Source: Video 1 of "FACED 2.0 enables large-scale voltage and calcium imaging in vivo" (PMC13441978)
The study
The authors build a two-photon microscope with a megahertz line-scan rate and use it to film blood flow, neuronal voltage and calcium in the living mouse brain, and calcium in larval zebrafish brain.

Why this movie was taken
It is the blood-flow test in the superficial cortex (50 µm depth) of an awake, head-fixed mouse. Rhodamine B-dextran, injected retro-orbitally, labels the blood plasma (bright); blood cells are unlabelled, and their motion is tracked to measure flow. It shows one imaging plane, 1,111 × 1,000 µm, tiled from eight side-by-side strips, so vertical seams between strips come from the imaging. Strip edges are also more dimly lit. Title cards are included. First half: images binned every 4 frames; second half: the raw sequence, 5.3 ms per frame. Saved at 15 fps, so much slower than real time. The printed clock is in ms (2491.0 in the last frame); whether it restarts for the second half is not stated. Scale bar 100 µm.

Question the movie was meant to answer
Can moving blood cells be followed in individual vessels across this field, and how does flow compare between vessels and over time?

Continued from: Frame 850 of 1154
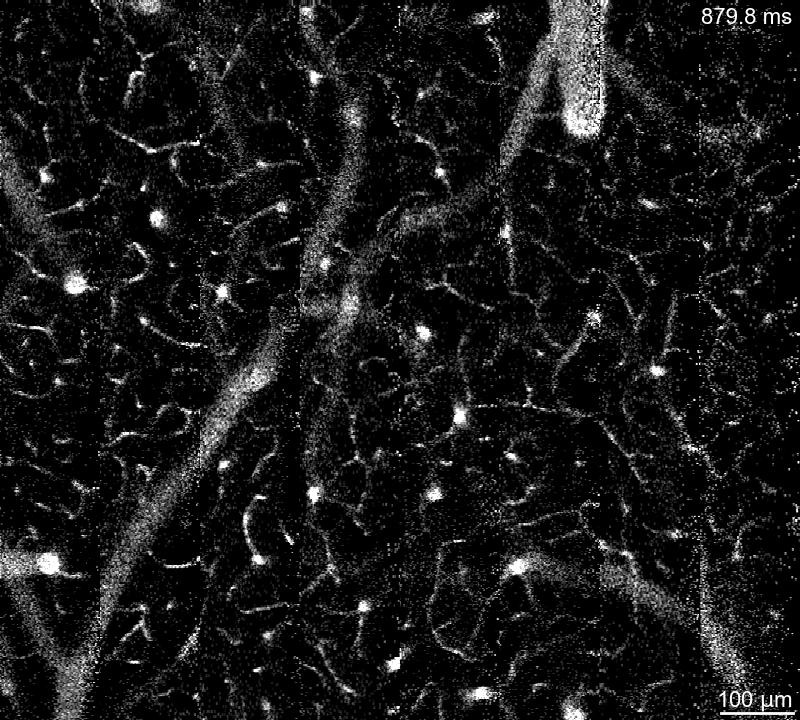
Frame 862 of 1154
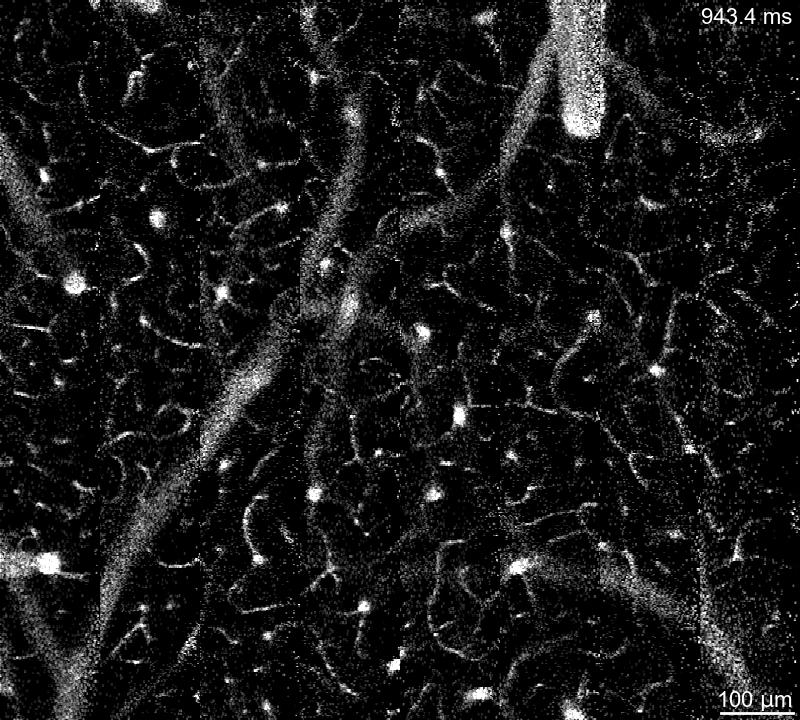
The circulation continues with little change over these 64 ms, and its capillaries still differ widely. Cells in the short curved capillary beside the broad diagonal vessel run at about 0.5 mm/s, those in the upper arm of the Y-shaped capillary right of the central junction creep at 0.1 mm/s or less, and those in the U-shaped capillary by the lower-right vessel are nearly at rest. A dark body is about to leave the capillary that curves toward the lower part of the diagonal vessel.

In the beaded capillary descending from the compact bright spot at far right, a bright point about halfway down stays in place. Plasma carried at the roughly 0.8 mm/s seen in its upper limb would have moved about 50 µm, so this point is probably a bend or branch running through the imaging depth. Not every bright bead is plasma between red cells.

Wide vessels hold their calibre. Apparent losses and gains of fine segments here are no larger than the noise of single images.

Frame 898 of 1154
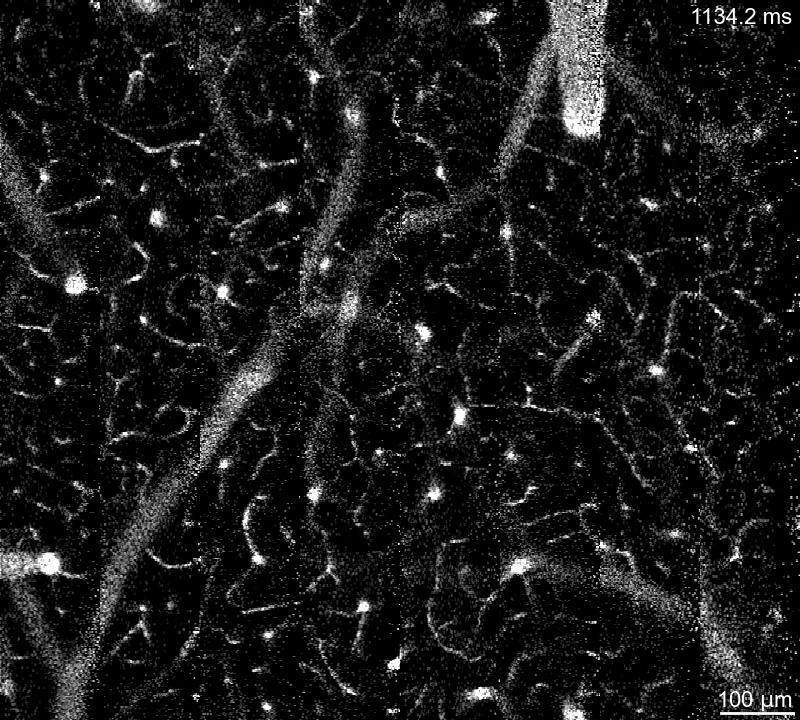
Stalled blood starts moving. In the U-shaped capillary beside the compact end of the lower-right vessel, shadows that had hardly moved tilt sharply at about 1.0–1.1 s, as red cells accelerate toward several tenths of a mm/s. Both limbs leading to the shared outlet start together, so a plug there, or just downstream, probably gave way. From other work, white cells often cause such plugs; none can be identified here.

At nearly the same time, the dark body in the capillary curving toward the lower part of the broad diagonal vessel reaches its end, and flow behind it speeds up from about 0.15 mm/s to 0.5 mm/s or more. The two capillaries are far apart. The coincidence could be chance or a brief rise in driving pressure, and most other capillaries show no matching jump.

In the beaded far-right capillary, the bright point stays in place while cells pass along the upper limb, which supports a bend or branch. Wide vessels show no convincing change in calibre over roughly two heartbeats.

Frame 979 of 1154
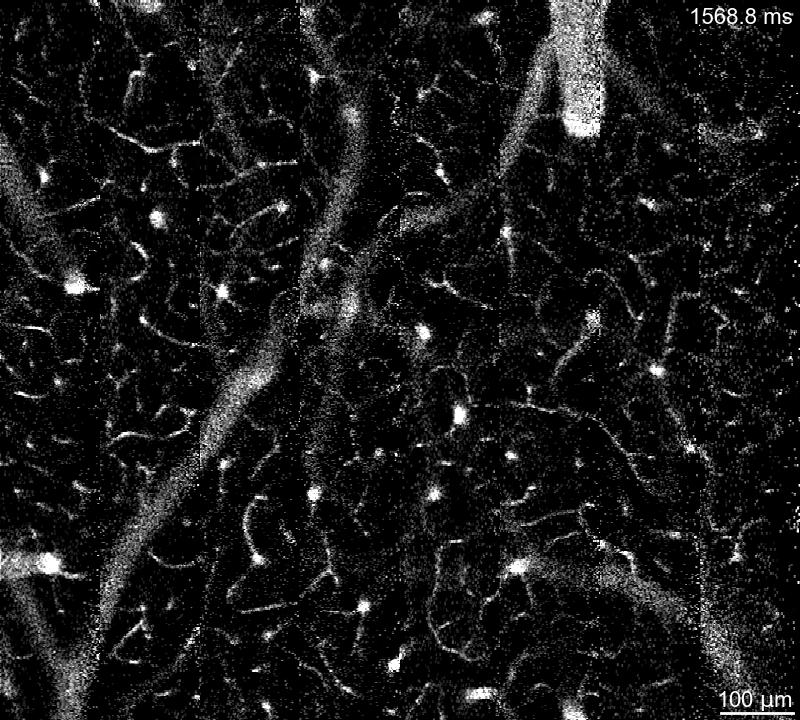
The freed U-shaped capillary beside the compact end of the lower-right vessel settles into steady flow, with red cells now running toward its outlet at about 0.4–0.5 mm/s. The capillary curving toward the lower part of the broad diagonal vessel flows at similar or higher speed after its dark body has left. Neither vessel changed visibly in width, so both gains come from a lost obstruction and not from dilation of these capillaries.

Another capillary is held up meanwhile. In the long, bent one at the upper left, cells had run at about 1 mm/s; between about 1.2 and 1.5 s a dark body creeps along its bright limb and the flow around it slows almost to nothing. Once the body moves on, cells stream again. This is what a slow white cell would do in a tube barely wider than itself, though a clump of red cells is possible.

The upper arm of the Y-shaped capillary right of the central junction keeps creeping at 0.1 mm/s or less. In the beaded far-right capillary the bright point has stayed in place for nearly 0.7 s while cells pass, favouring a bend or branch. Wide vessels hold their calibre over roughly four to five heartbeats.

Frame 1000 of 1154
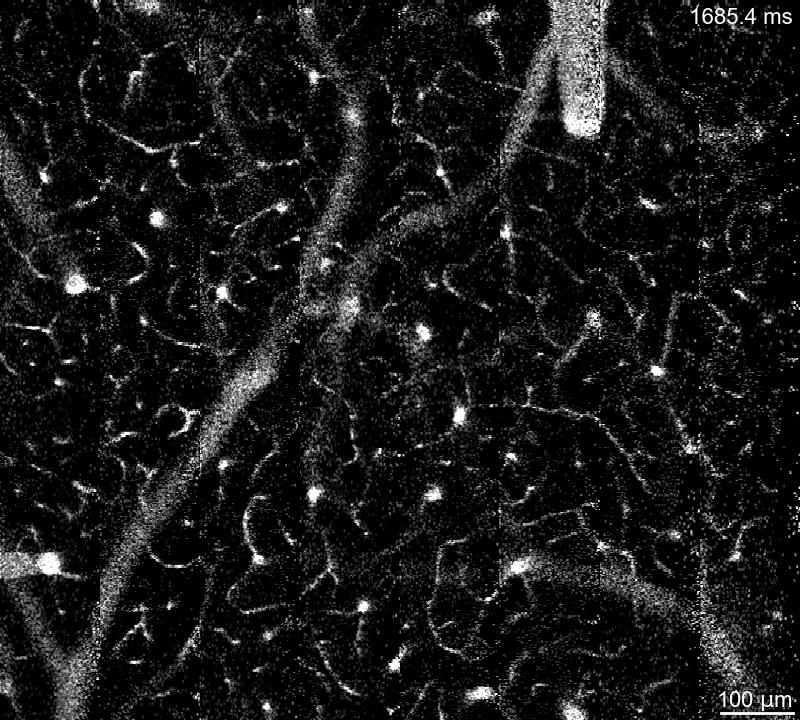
A plasma-rich stretch enters the capillary loop beside the broad diagonal vessel. By about 1590 ms its rim is much brighter than before, which makes the loop look rounder although its path is unchanged. Plasma nearly free of red cells is what would be expected ahead of a slow, bulky cell that red cells cannot overtake, so a white cell is probably on its way.

Two other capillaries show the same traffic. A dark body reaches the fork of the Y-shaped capillary right of the central junction from its left-hand inlet, while cells in the upper arm are still creeping. In the beaded far-right capillary, the stretch below the fixed bright point darkens by about a third as cells pass, having been plasma-bright just before; the point itself stays in place, so blood has a path past it.

The branch from the blunt-ended vessel to the central junction keeps its brightness and its calibre. Over about one heartbeat, wide vessels show no convincing pulse in width.

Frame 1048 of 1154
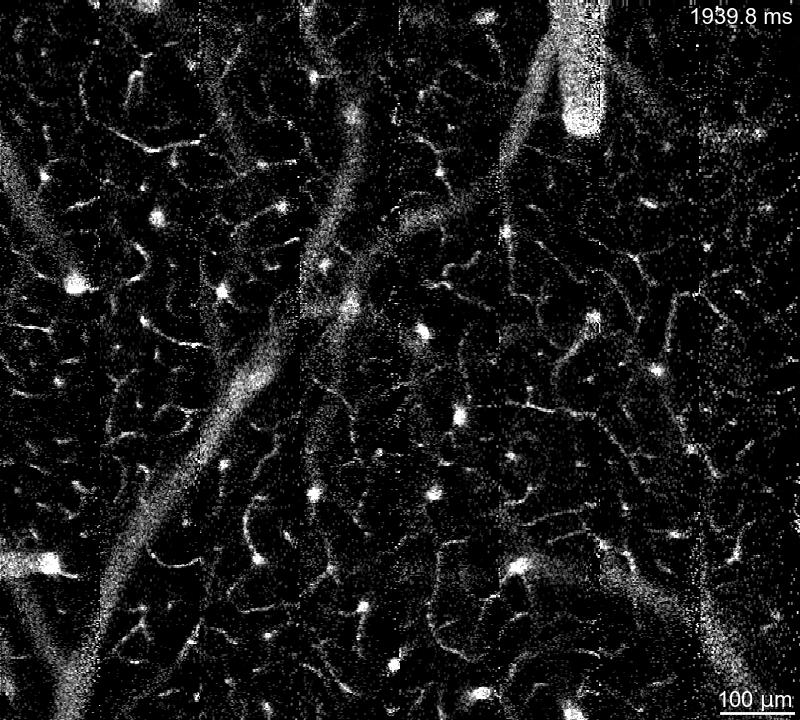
A large dark body crosses the capillary loop beside the broad diagonal vessel, and this is what seems to break the loop up. Behind the bright plasma, a gap some 20–30 µm long enters the lower limb at about 1690 ms and travels up and around the rim at about 0.3 mm/s. The bright part shrinks ahead of it, the rim is darkest near 1830–1860 ms, and cells and plasma refill the loop by about 1930 ms. A gap advancing along a fixed path is blood traffic; it is probably a white cell with red cells behind it, though a tight red-cell train is possible.

Right of the central junction, the body at the fork of the Y-shaped capillary moves on into the lower arm from about 1750 ms. The upper arm, which had crept for about a second, brightens with plasma and is released by about 1900–1950 ms. So that body had probably been holding back flow through the shared inlet.

The lower-right vessel keeps its brightness beyond its compact end, and wide vessels hold their calibre over two to three heartbeats.

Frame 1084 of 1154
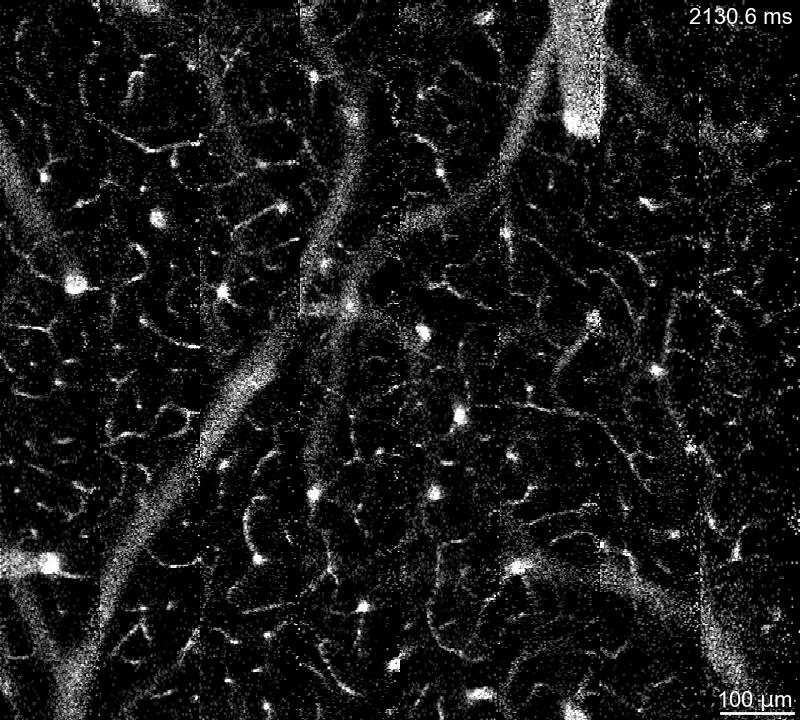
The loop beside the broad diagonal vessel is filled again, and ordinary cell traffic runs through it at a few tenths of a mm/s: the large dark body has passed without leaving a block. In the Y-shaped capillary right of the central junction, the body that left the fork travels down the lower arm and is leaving the visible stretch at the end. Its upper arm now flows at about 0.4–0.5 mm/s, several times faster than before, so removing one slow cell has restored flow.

Beside the middle of the diagonal vessel, another capillary brightens by about 2.1 s as a plasma-rich stretch enters, the same pattern that preceded the body in the loop.

In the beaded far-right capillary, the short stretch above the lower fork brightens for about 50 ms near 2.1 s, much as a packet of plasma would. The fixed bright point does not move. Wide vessels hold their calibre and brightness, including the lower-right vessel beyond its compact end.

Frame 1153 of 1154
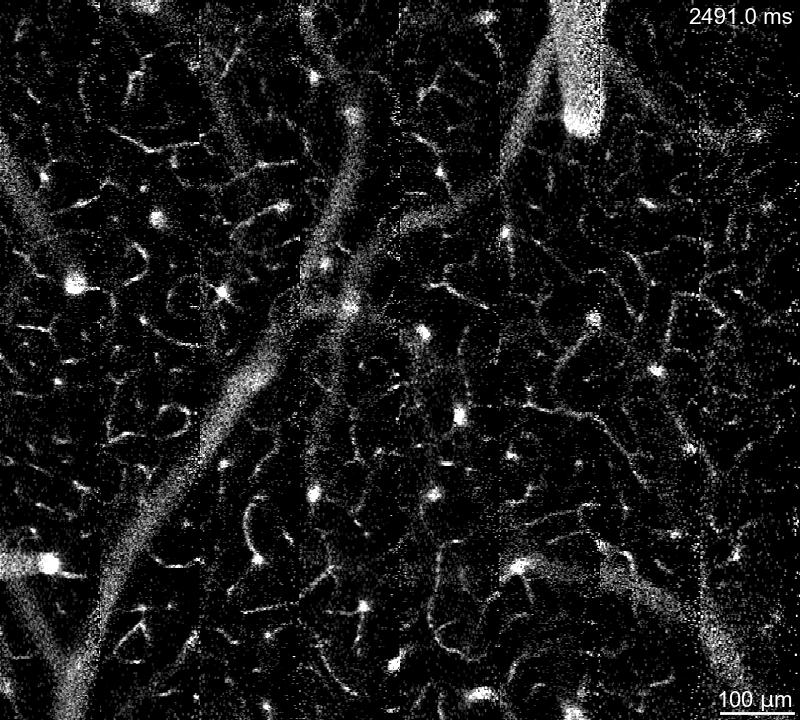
Blood cells go on streaming through most capillaries to the end, each vessel at its own pace. Beside the middle of the broad diagonal vessel, the plasma-bright stretch is followed by a dark body that crosses by about 2.4 s. In the beaded far-right capillary, the stretch above the lower fork darkens at about 2.2–2.3 s and then recovers as cells pass, while the bright point above stays put. The loop beside the diagonal vessel keeps its ordinary cell traffic.

Over these 2.5 s, cells can be followed in more than a hundred capillary stretches across the field, at a median of about 0.4 mm/s and mostly between 0.2 and 0.6 mm/s. Speeds change most where a slow body passes or a plug clears; many other capillaries keep a nearly constant pace. Faster capillaries are probably under-represented, because their shadows move too far between the images compared.

Wide vessels show no convincing calibre change across roughly three to four more heartbeats, and their flow is too fast or too crowded with cells to track here. So the movie answers the question for slow and moderate capillaries, but not for the large supply and drainage vessels.

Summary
Blood supplies the superficial cortex through wide vessels joined to a capillary mesh. Rhodamine B-dextran marks plasma, so unlabelled cells appear as moving gaps.

In the binned half, to 9985 ms, the network and the wide vessels' calibre stay constant, and no dye leakage is evident. Flow within capillaries changes one vessel at a time. The U-shaped capillary beside the lower-right vessel's compact end is almost stalled until about 1.0 s, then runs at 0.4–0.5 mm/s. Beside the broad diagonal vessel one capillary stops from about 4.0 to 7.1 s. Right of the central junction, a dark body lodges in the Y-shaped capillary at about 4.3 s and stays to the end.

The raw half shows the first 2.5 s again at 5.3 ms. Large dark bodies, often with bright plasma ahead, creep through several capillaries. One crosses the loop beside the diagonal vessel at about 1690–1880 ms, which makes the loop seem to break up and re-form. Brain movement is not needed: successive 0.4 s averages change by more than 30% in under 1% of the vessel area.

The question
Yes for many capillaries, not for the wide vessels. Gaps advance steadily in 107 of 178 capillary stretches examined, spread over all eight strips (frames 685–1153). Median speed is about 0.4 mm/s, mostly 0.2–0.6, with a range of about 0.03–1.4 mm/s. Earlier kilohertz imaging found a median of 1.42 mm/s in superficial capillaries (PMC9191662); faster vessels are probably missed here. Neighbours can differ several-fold: about 0.6 mm/s in the short curved capillary beside the diagonal vessel, 0.2–0.3 mm/s in the beaded branch below the central junction. Over time many hold a steady speed, while others slow, stop or restart within about 0.1 s. Wide vessels could not be tracked, and heartbeat pulsation of capillary speed was not resolved.

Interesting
1. The Y-shaped capillary is crossed by one slow body (about 1.6–2.1 s) and plugged by the next from about 4.3 s. Each time, the other arm crawls beforehand and is released afterwards. A white cell holding back the shared inlet would do this; a red-cell clump could too. My confidence in the plug is high, in the cell type moderate. White-cell and platelet labels would settle it.

2. The U-shaped capillary's limbs start together at about 1.0 s, and a distant capillary also speeds up near that moment. A cleared plug at the shared outlet explains the first; a pressure rise could link both. My confidence in a local plug is moderate. Simultaneous blood pressure, movement recording and repeated filming would test the coincidence.

3. The bright point in the beaded far-right capillary stays put while cells run down its upper limb at about 0.8 mm/s and gaps appear below it. It is probably a bend or branch in depth. My confidence is fairly high. A depth stack would confirm it.

